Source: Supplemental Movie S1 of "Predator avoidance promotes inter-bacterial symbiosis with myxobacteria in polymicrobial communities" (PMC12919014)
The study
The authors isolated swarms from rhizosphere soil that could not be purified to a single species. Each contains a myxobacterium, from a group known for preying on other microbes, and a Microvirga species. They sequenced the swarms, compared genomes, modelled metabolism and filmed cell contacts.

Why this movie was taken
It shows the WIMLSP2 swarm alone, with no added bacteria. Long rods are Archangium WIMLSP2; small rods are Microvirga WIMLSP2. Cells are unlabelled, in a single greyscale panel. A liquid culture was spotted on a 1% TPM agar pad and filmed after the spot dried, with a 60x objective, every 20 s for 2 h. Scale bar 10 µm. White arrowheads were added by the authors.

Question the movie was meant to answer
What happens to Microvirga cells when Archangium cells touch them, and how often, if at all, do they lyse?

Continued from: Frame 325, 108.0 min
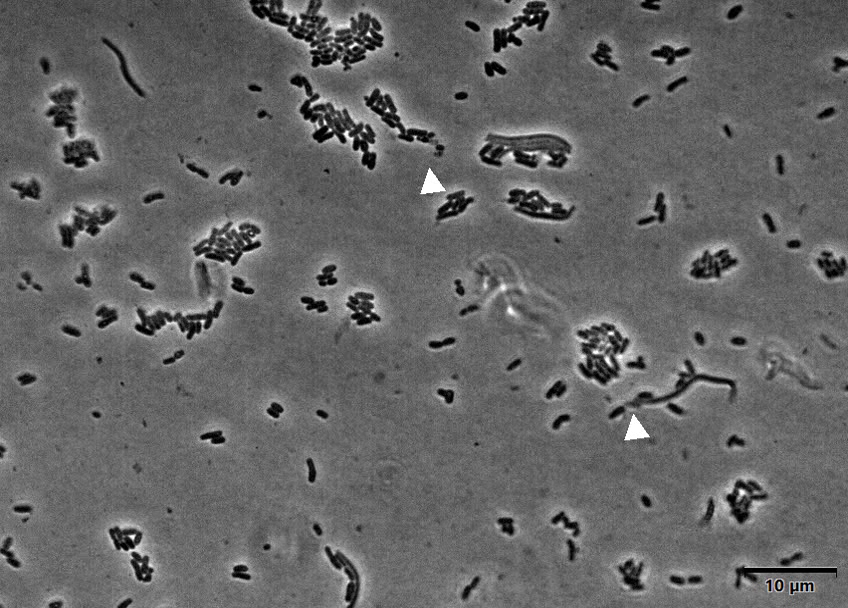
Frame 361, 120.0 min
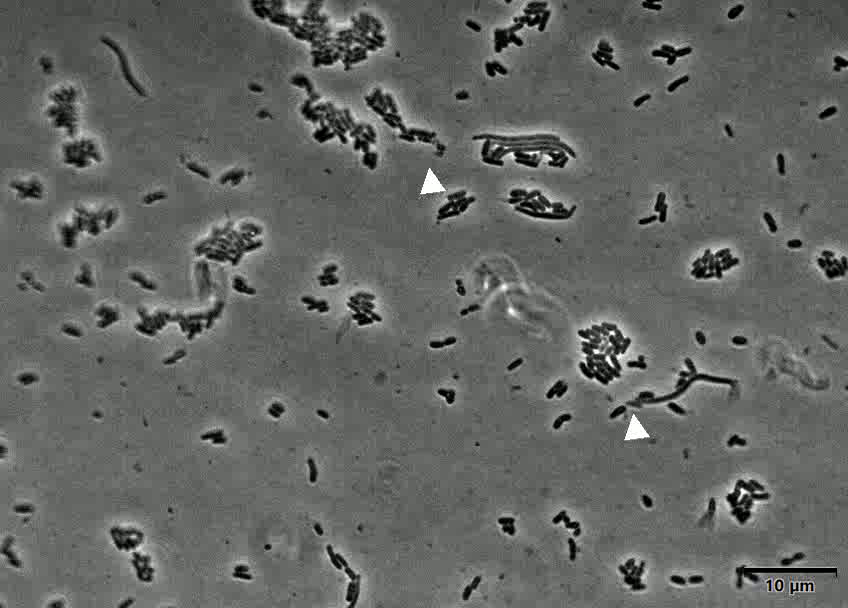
The *Archangium* cells keep gliding and reversing to the end, and the *Microvirga* lysed earlier remain as ghosts and fragments among living-looking neighbours. The bead, fragment and wisps at the end of the upper chain change little once the *Archangium* have gone, so this residue is not quickly cleared. At the lower arrowhead the group stays nearly still with its rear tip at the pale ghost, while the other *Microvirga* it touches are dark. I see no clear new lysis in these last 12 min.

In the raft, the *Archangium* slide along one another. By 118 min one tip extends past the *Microvirga* and the raft resolves into parallel strands with staggered ends, so these cells are aligned but not locked together. The bottom-edge *Archangium* has drawn back from its chain by 120 min, leaving whole cells.

The isolated *Archangium* leaves the field by 116 min, then one returns along the same path to nearly the same place at about 3 µm/min. It is probably the same cell retracing its slime trail.

The faint coil beyond the lower arrowhead keeps changing shape, favouring a living, out-of-focus cell over a ghost, though neither it nor the central cell recovers. *Microvirga* on the left blur together whether touched or not, which is focus loss. The arrowhead ghosts differ, because single cells paled beside sharp neighbours. Over two hours, contact-linked lysis is real but affects few of the cells touched.

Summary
On nearly nutrient-free agar, *Archangium* supplies almost all the movement and occasionally kills *Microvirga*. The flexible rods glide lengthwise, reverse, split and regroup, at roughly 1-6 µm/min for a lone cell touching nothing. *Microvirga* stay nearly in place unless dragged: one moved about 3 µm by 37 min, and another was carried back to the lower arrowhead by 60 min. For the first hour I saw no clear lysis despite repeated and sustained contact. Then a *Microvirga* rod lying across an *Archangium* at the upper arrowhead narrowed from 64 min and collapsed to a bead and stub by 68 min, and a neighbour probably paled by 80 min. A rod in the next clump turned grey at 77-79 min, and the carried cell began to fade at about 79 min, leaving a ghost under the *Archangium* group. Neighbours stayed dark. By 106 min the *Archangium* had left the upper chain, exposing the remnants, and formed a raft along another clump. The central *Archangium* and one beyond the lower arrowhead lost their dark outlines by 95-98 min, probably by leaving the focal plane.

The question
*Microvirga* touched by *Archangium* usually survive, but some lyse. I count three clear losses of dark cell body, one probable and one doubtful, all between about 64 and 90 min. Two of the clear ones, the rod at the upper arrowhead and the cell at the lower, lysed in contact, and the authors' arrowheads point to these sites. The third paled about 14 min after its last visible touch, so its link to contact is weaker. Focus loss does not explain them, because cells beside them stayed dark, and none of 36 single cells or clumps away from these contacts lost dark area. Lysis is slow: more than an hour of contact at the upper arrowhead and about 30 min at the lower one, against 5-10 min for *M. xanthus* and its prey (PMC10433427). It is also infrequent: most touched cells, including the lower cluster, the bottom-edge chain and most of the vacated clumps, were whole at the end. This is not a per-contact rate, since contacts were not counted, crowded cells are hard to resolve and late blur hides the left side. Whether *Microvirga* resists attack or *Archangium* rarely attacks is not shown.

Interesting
1. Lysis came late and struck single cells beside untouched-looking neighbours (64-90 min). Killing may need long contact, or only weakened *Microvirga* may be vulnerable; spontaneous death is possible for the one not being touched. The events are clear, their cause less so. Propidium iodide with tracked contact times, and *Microvirga* alone on the same agar, would separate these.

2. *Archangium* dragged a *Microvirga* to the place where it later lysed, and the group stayed over its ghost (47-120 min). Adhesion may bring prey along, or the cell was merely caught in the tangle. The transport is clear, a role in feeding is a guess. Labelled *Microvirga* contents would show uptake.

3. Two *Archangium* became faint, changing coils (80-120 min). They may be burrowing into agar or lifting off it. I am fairly confident they left focus, because one recovered by 92.7 min before fading again. Z-stacks with a membrane dye would show where they went.

4. The dark area of uncontacted *Microvirga* rose by about a fifth on average over two hours, which may be slow growth or a change of contrast. Division tracking with and without *Archangium*, on TPM and richer agar, would test whether survivors feed on their dead.

